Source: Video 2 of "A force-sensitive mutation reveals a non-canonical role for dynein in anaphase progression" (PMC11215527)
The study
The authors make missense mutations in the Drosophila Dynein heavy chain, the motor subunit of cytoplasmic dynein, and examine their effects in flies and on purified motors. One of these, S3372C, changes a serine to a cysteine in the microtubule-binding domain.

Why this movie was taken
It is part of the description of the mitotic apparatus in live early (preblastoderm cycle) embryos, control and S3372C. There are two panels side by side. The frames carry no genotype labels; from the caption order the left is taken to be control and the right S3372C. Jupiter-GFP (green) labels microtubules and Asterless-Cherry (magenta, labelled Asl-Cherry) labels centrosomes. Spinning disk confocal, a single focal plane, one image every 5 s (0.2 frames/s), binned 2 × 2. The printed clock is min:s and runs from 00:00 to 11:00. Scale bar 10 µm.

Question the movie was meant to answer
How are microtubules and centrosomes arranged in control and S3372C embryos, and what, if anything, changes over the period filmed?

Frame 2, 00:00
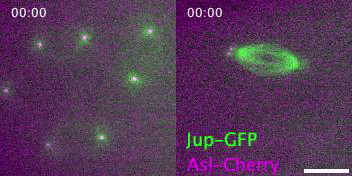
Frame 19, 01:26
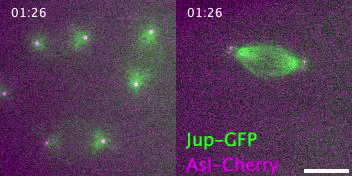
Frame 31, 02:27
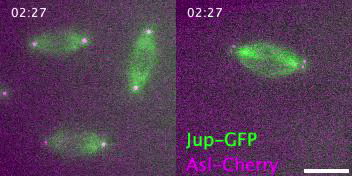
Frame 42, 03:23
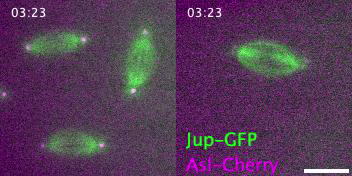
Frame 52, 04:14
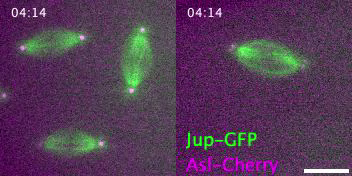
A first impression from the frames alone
Mutant centrosomes stop at the separation control centrosomes reach just before migrating apart. Frames: S3372C poles carry Asterless doublets (one from the first frame, the other once it comes into focus) that only widen from about 1.1-1.2 to 1.3-1.4 µm in 11 min, while control metaphase poles show single dots. Control pairs creep to a similar 1.1-1.35 µm by 08:02 and then move to several µm. Established: new fly centrioles gain Asterless as they disengage, and prolonged mitosis in other cells can cause early disengagement. Inference: the mutant may complete the local disengagement step under metaphase arrest but be blocked before the migration step, which needs mitotic exit, dynein on a nuclear envelope, or both. This would split the centrosome cycle into an exit-independent and an exit-dependent part.

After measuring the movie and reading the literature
Split centrosomes barely drift apart in arrested mutant
In one fly embryo spindle arrested by a dynein mutation, both poles carry two already separate centrosome dots that drift apart at least ten times more slowly than six pairs in a normal embryo leaving mitosis, and those normal pairs show no lasting stop at the distance where the mutant pairs sit.

The tests that would settle the cause are missing: the splitting was not filmed, there is no mother/daughter marker, no 3D, no wild-type metaphase arrest, and only one mutant spindle. What follows is what two mutant poles and six to seven control poles can show.

A fly centrosome holds a mother and a daughter centriole. The daughter gains Asterless as it disengages in mitosis, so two Asterless dots at one pole suggest that the pair has come apart. Do mutant pairs halt at the distance control pairs reach just before migrating?

The doublets are real at 2 of 2 mutant poles. Fits calibrated by injection (40/40 found from 0.7 µm, 0/40 at 0.2 µm) put them at about 1.1-1.25 µm early and 1.3-1.4 µm late, widening at 0.03 µm/min. Tilt or scale may add to this: one plane, focus gaps, and a spindle that lengthens about 5%. In metaphase 7 of 7 control poles are single at this resolution, apart from scattered marginal fits; splits below about 0.5 µm would be missed.

The matching stop is not seen. After anaphase onset 6 of 6 control pairs cross 1.0-1.6 µm at 0.38-1.69 µm/min and spend 0.17-0.76 min at 1.1-1.4 µm; a simulated half-minute pause would give 0.85-1.35 min. Against this, 3 of 6 pairs slowed locally there in a noisier measure, and pair E's slope is poorly bounded, so a brief slowing is possible. A fixed mutant spindle with wider clusters, by eye, argues against a ceiling (Fig 5C).

So the pairs in this spindle sit apart without anaphase and drift at least ten times more slowly than control pairs leaving mitosis, comparing slopes. Loss of centriole association in a long metaphase is the likeliest cause, but they may have been split before filming, and weakened dynein or earlier centrosome errors would also fit: centrosome number is widely disturbed in this mutant (Fig S2D).

The paper notes two centrosomes at each pole of this spindle (Fig S2E), but I found no spacing or kinetics in Figs 5-8, S2-S4 or the passages read. The nearest other paper, on Spindly-depleted fly embryos, reports arrest and centrosome pairs at poles. New here are only the drift rate in one spindle and the missing control pause.

Verdict: doublets and slow drift confirmed, shared stopping point not supported, two-step model untested.

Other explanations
1) Centrosomes already abnormal before arrest (over-duplication, captured free centrosomes, earlier failed division). For: over 1 µm apart at frame 2, 0 to more than 4 dots per spindle in Fig S2D, detached asters in V1. Against: exactly two similar dots at 2 of 2 poles. About 0.3.
2) Weakened dynein itself loosens pairs or stops migration, independent of arrest. For: Spindly depletion gives pole pairs. Against: absence of mitotic exit would also explain it. Untested; about 0.3, and can hold together with the main reading, so these figures do not sum to 1.
3) Control metaphase poles are equally split but unresolved. Excluded above about 0.7 µm (40/40 injections found), not below 0.4-0.5 µm.
4) Focus or projection artefact. Rejected for the doublets (2 of 2 poles, seen each time focus returns); possible for part of the 0.14-0.23 µm widening.
5) Hard ceiling on mutant spacing. Not shown: Fig 5C has a mutant spindle with wider Cnn clusters, about 2 µm by eye; the two poles are still widening.

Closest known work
Nearest apart from the source: PMC6027351 (opened): Spindly RNAi fly embryos arrest in metaphase; under a milder RNAi about 20% of the abnormal embryos have centrosome defects including a pair at one or both poles or detachment. Fixed, no spacing over time; arrest and pairs come partly from different RNAi conditions.
PMC11215527 (opened): two centrosomes per pole in this spindle; no spacing or kinetics.
PMC4583256 (opened): STLC-arrested human cells separate centrioles over hours, separase-independent, PLK1-dependent; mostly not in nocodazole.
PMC4046630, PMC4918730 (opened, passages): Asl joins fly daughters as they disengage; no arrest tested in what I read.
PMC9210305 (opened, passages): live centrosome separation in fly embryos, 4.4±0.7 µm when complete; slower in cen mutants; no arrest.
PMC3154958 (opened, keyword passages): nothing on doublets found.
PMC3722485, PMC4191886: search openings only.
Memory lead, not found or read: Vidwans et al. 1999 on fizzy and timely disengagement in fly embryos, which could already cover the two-step idea.
Left as new: the spacing and drift rate of two pairs in one arrested spindle, and the lack of a matching control pause in 6 pairs.

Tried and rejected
First fitting run gave no output. First tracker lost several control poles late; positions were re-seeded by hand. Pole C dropped after frame 70, where it reaches the clock. The shared stopping distance was tested by crossing times (mixed: local slowing in 3 of 6 pairs) and then by slope and dwell with simulated pauses (no pause of 0.5 min or more in 6 of 6). My earlier 'about twenty times slower' is withdrawn: the ratio of slopes is about 12 to 58, so 'at least ten times'; F's lower bound (0.09 µm/min) alone allows only about threefold. V1 and V3 have no centriole dots. Summed peak amplitude and dot ratio in the mutant (149-156; 0.76-0.81) overlap control (140-218; 0.59-0.89), so no Asl loading difference is claimed.

